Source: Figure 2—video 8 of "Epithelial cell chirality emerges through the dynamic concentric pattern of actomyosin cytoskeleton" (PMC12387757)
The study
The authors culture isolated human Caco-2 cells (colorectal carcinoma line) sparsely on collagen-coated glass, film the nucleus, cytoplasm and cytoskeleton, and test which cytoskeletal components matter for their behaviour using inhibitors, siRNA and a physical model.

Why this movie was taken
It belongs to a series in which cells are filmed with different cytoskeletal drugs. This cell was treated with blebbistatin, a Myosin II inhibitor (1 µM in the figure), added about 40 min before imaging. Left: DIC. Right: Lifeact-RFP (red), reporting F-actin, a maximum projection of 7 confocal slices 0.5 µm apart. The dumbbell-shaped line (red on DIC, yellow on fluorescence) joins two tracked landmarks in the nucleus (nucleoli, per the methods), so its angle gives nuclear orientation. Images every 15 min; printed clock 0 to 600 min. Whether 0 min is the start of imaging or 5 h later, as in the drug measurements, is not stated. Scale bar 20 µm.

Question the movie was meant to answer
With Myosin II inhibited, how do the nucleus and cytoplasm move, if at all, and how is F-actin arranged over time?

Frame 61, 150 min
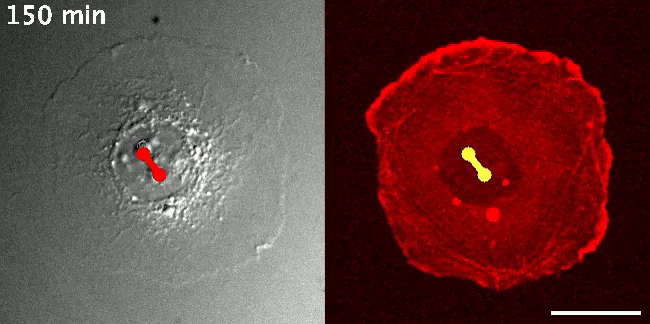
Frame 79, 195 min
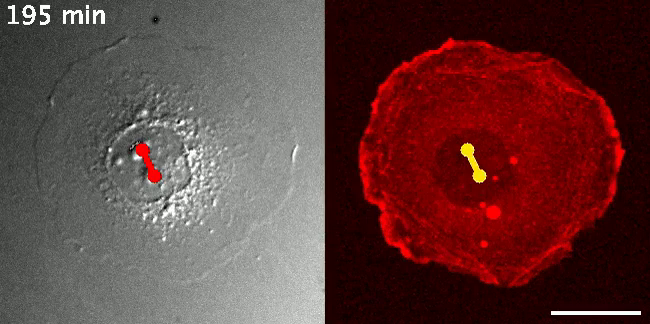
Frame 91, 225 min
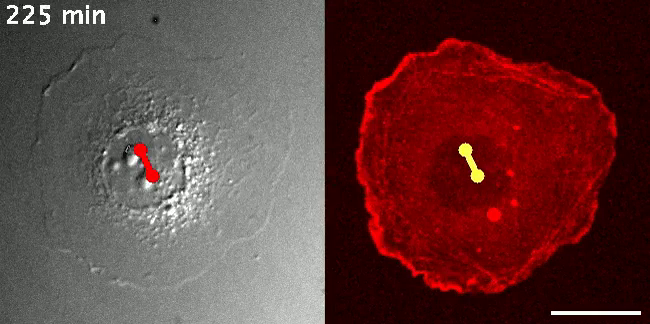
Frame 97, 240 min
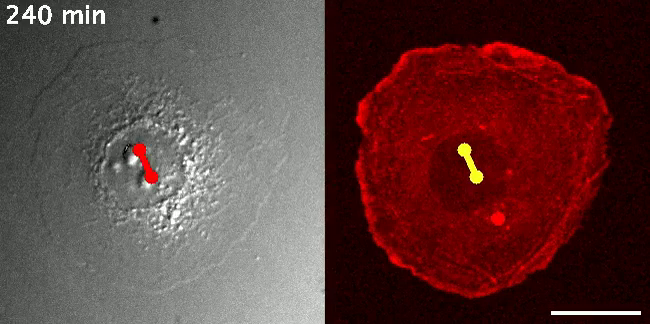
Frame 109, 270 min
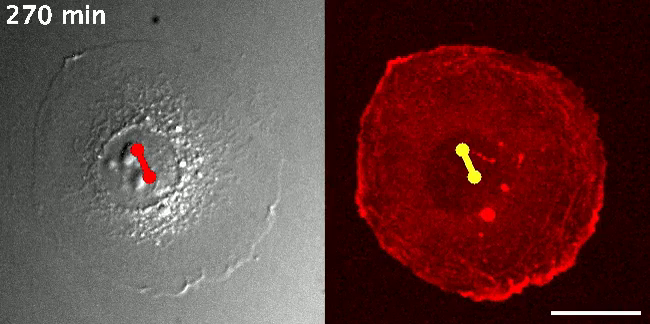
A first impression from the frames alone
The zone of strongest protrusion appears to travel anticlockwise around the margin, opposite to the earlier clockwise turning of the nucleus, and it continues while the nucleus is paused. The notes describe edge actin assembly as relocating, but the positions form a rough sequence. The thickest Lifeact rim lies near 11 o'clock at 150 min, 8 at 195, 7 at 210-225, 5 at 255-270, 4 at 300, 2-3 at 315-330, 1 at 345, 12 at 360-375, 10 at 390-405 and 9 at 420-435. That is a little over one anticlockwise circuit in under five hours, roughly 80-90 degrees per hour by eye. At about 20 degrees per image, 15 min sampling should not alias it. A similar but patchier drift (12 to 9 to 7-8 o'clock) may occur at 0-90 min. There are exceptions: secondary rims on the right at 165-180 min and an upper-right lobe at 240 min. Lateral protrusion waves are known in spreading cells. A consistent handedness under partial Myosin II inhibition, uncoupled from and opposite to nuclear rotation, would be new relative to the background. It would suggest that a handed edge process survives when turning of the contents fails. That interpretation is inference from one cell.

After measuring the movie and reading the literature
Edge actin travels anticlockwise while the nucleus is still
In one myosin-inhibited human epithelial cell, a patch of strong edge actin travelled about once around the margin anticlockwise while the nucleus slowed and nearly stopped, and one of two untreated cells showed a similar anticlockwise edge wave while its nucleus turned clockwise.

A round Caco-2 cell under blebbistatin does not protrude evenly. One sector of its margin builds a thick F-actin rim, and that sector moves. I segmented the Lifeact outline at all 41 time points and unwrapped the rim by angle. A diagonal band runs anticlockwise from about 11 o'clock at 150 min, through 5 at 255 min and 12 at 360 min, to about 9 at 420 min. This is just over one circuit, near 95 degrees per hour. Rim direction exceeds a null with no preferred direction (D=0.45, p=0.005), and a fixed centre or other rim width does not change that. The rim marks edge that has just advanced (r=0.60). The evidence is not uniform: edge velocity is weaker (p=0.05-0.06, and 0.24 at 150-450 min), radius is not significant (p=0.15), the rim result does not survive strict correction for all my tests, and the suggested 0-90 min episode is unsupported.

The nucleus turned about 75 degrees clockwise by 195 min and then almost stopped. The ridge visibly continues from 255 to 420 min, though the 255-600 min window alone reaches only p=0.07.

Comparison cells change the meaning. Of two untreated cells, one (Video 1) has a clearer anticlockwise wave in rim, radius and edge velocity. Its notch can be followed by eye, while its nucleus turns 590 degrees clockwise. So blebbistatin is not required. The other untreated cell shows no significant direction, nor do the Myosin II siRNA, CK666 or SMIFH2 cells; SMIFH2 leans clockwise. In total, 2 of 6 cells carry a significant wave, both anticlockwise. Chance alone gives that agreement half the time. Handedness, and any role for Arp2/3 or Myosin II, are untested.

In the passages and figures I examined, the source paper plots nuclear rotation and mentions lamellipodia in all directions, but no travelling edge wave. I did not open Figure 3, whose panel C shows a blebbistatin cell; its caption describes fixed staining. Lateral waves around spreading cells are established (PMC3914813). What is left as new is a slow wave in this chiral cell type, opposite to the nucleus.

My conclusion: probably a real wave of a known kind, seen here in one blebbistatin and one untreated cell. The test of handedness is cheap: Figure 2 reports 19 DMSO, 10 blebbistatin and 13 CK666 cells, and scoring wave direction in such films would decide it.

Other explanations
1) A handed edge wave, opposite to nuclear rotation, intrinsic to Caco-2 (about 18%). For: 2 of 2 significant cells go anticlockwise at similar speeds (76-116 deg/h over whole films). Against: 4 of 6 cells show none; only 1 of 2 untreated and 1 of 2 Myosin-II-reduced cells have it.

2) Irregular pulses that only look like a sequence (about 10%). For: exceptions at 165, 225, 240 min; edge velocity p=0.05-0.06; main-movie p=0.005 does not survive correction for about 18 tests. Against: no time-shuffled order reached the rim D in 2000 trials; continuous 255-420 min ridge.

3) Artefact of centring, band width, saturation or illumination (about 4%). Against: a fixed centre and three band widths agree; about 2.5% of rim pixels are near saturation in the sampled frames; fixed uneven illumination gives vertical bands, and the time mean was removed.

4) Passive counter-rotation balancing the nuclear flow. Against: the ridge goes on when the nucleus is nearly still. Peripheral fibres do not obviously turn as a whole by eye (not measured).

5) Loss of Myosin II activity creates the wave. Against: untreated Video 1 has it; the siRNA cell does not (rim D=0.19, p=0.20), though its knockdown of IIA may be partial.

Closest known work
Nearest paper opened: PMC3914813 (passages), Formation of Transient Lamellipodia. It states that a variety of spreading cells exhibit lateral waves travelling around their circumference, citing Doebereiner et al. 2006 (not opened), and models excitable branching. Same: protrusions travelling along the perimeter. Different: no handedness or nuclear rotation in the passages read; cycles of about 10 min or less, against hours per circuit here. Left as new: such a slow wave seen in Caco-2, opposite to a clockwise nucleus in one untreated cell and continuing past nuclear slowing in one blebbistatin cell.

PMC12387757 (source, passages opened): clockwise nucleus and flow; no edge wave found.

PMC3305346 (abstract only): Dictyostelium curvature waves, about 35 um/min, far faster.

PMC7929972 (abstract only): spot and spiral GTPase wave models.

PMC10942803 (abstract only): myoblast chirality of organelles and groups, not an edge wave.

PMC3542403 (travelling actin waves review) could not be opened.

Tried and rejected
Wave as specific to Myosin II inhibition (rejected: stronger in untreated Video 1, not detected in the siRNA cell). The 0-90 min episode (not supported, p=0.58). A universal anticlockwise bias (not shown: 4 of 5 other movies have no significant direction; SMIFH2 leans clockwise; Video 3 changes sign). Artefacts of centre, band width, saturation, illumination and aliasing (not supported). Main-movie radius (p=0.15) and edge velocity (p=0.05-0.06; 0.24 in the chosen window) are not significant. The window with the nucleus still throughout (255-600 min) is p=0.07 for rim. About 18 whole-film direction tests were run: Bonferroni threshold 0.0028, which Video 1 passes (p<=0.001) and the main rim (p=0.005) does not. SMIFH2 and Video 3 outlines are poorer where the rim is faint, so those nulls are weak. DIC edge not used because its contrast depends on orientation. Eight of ten literature searches were used, so absence from print is not established.

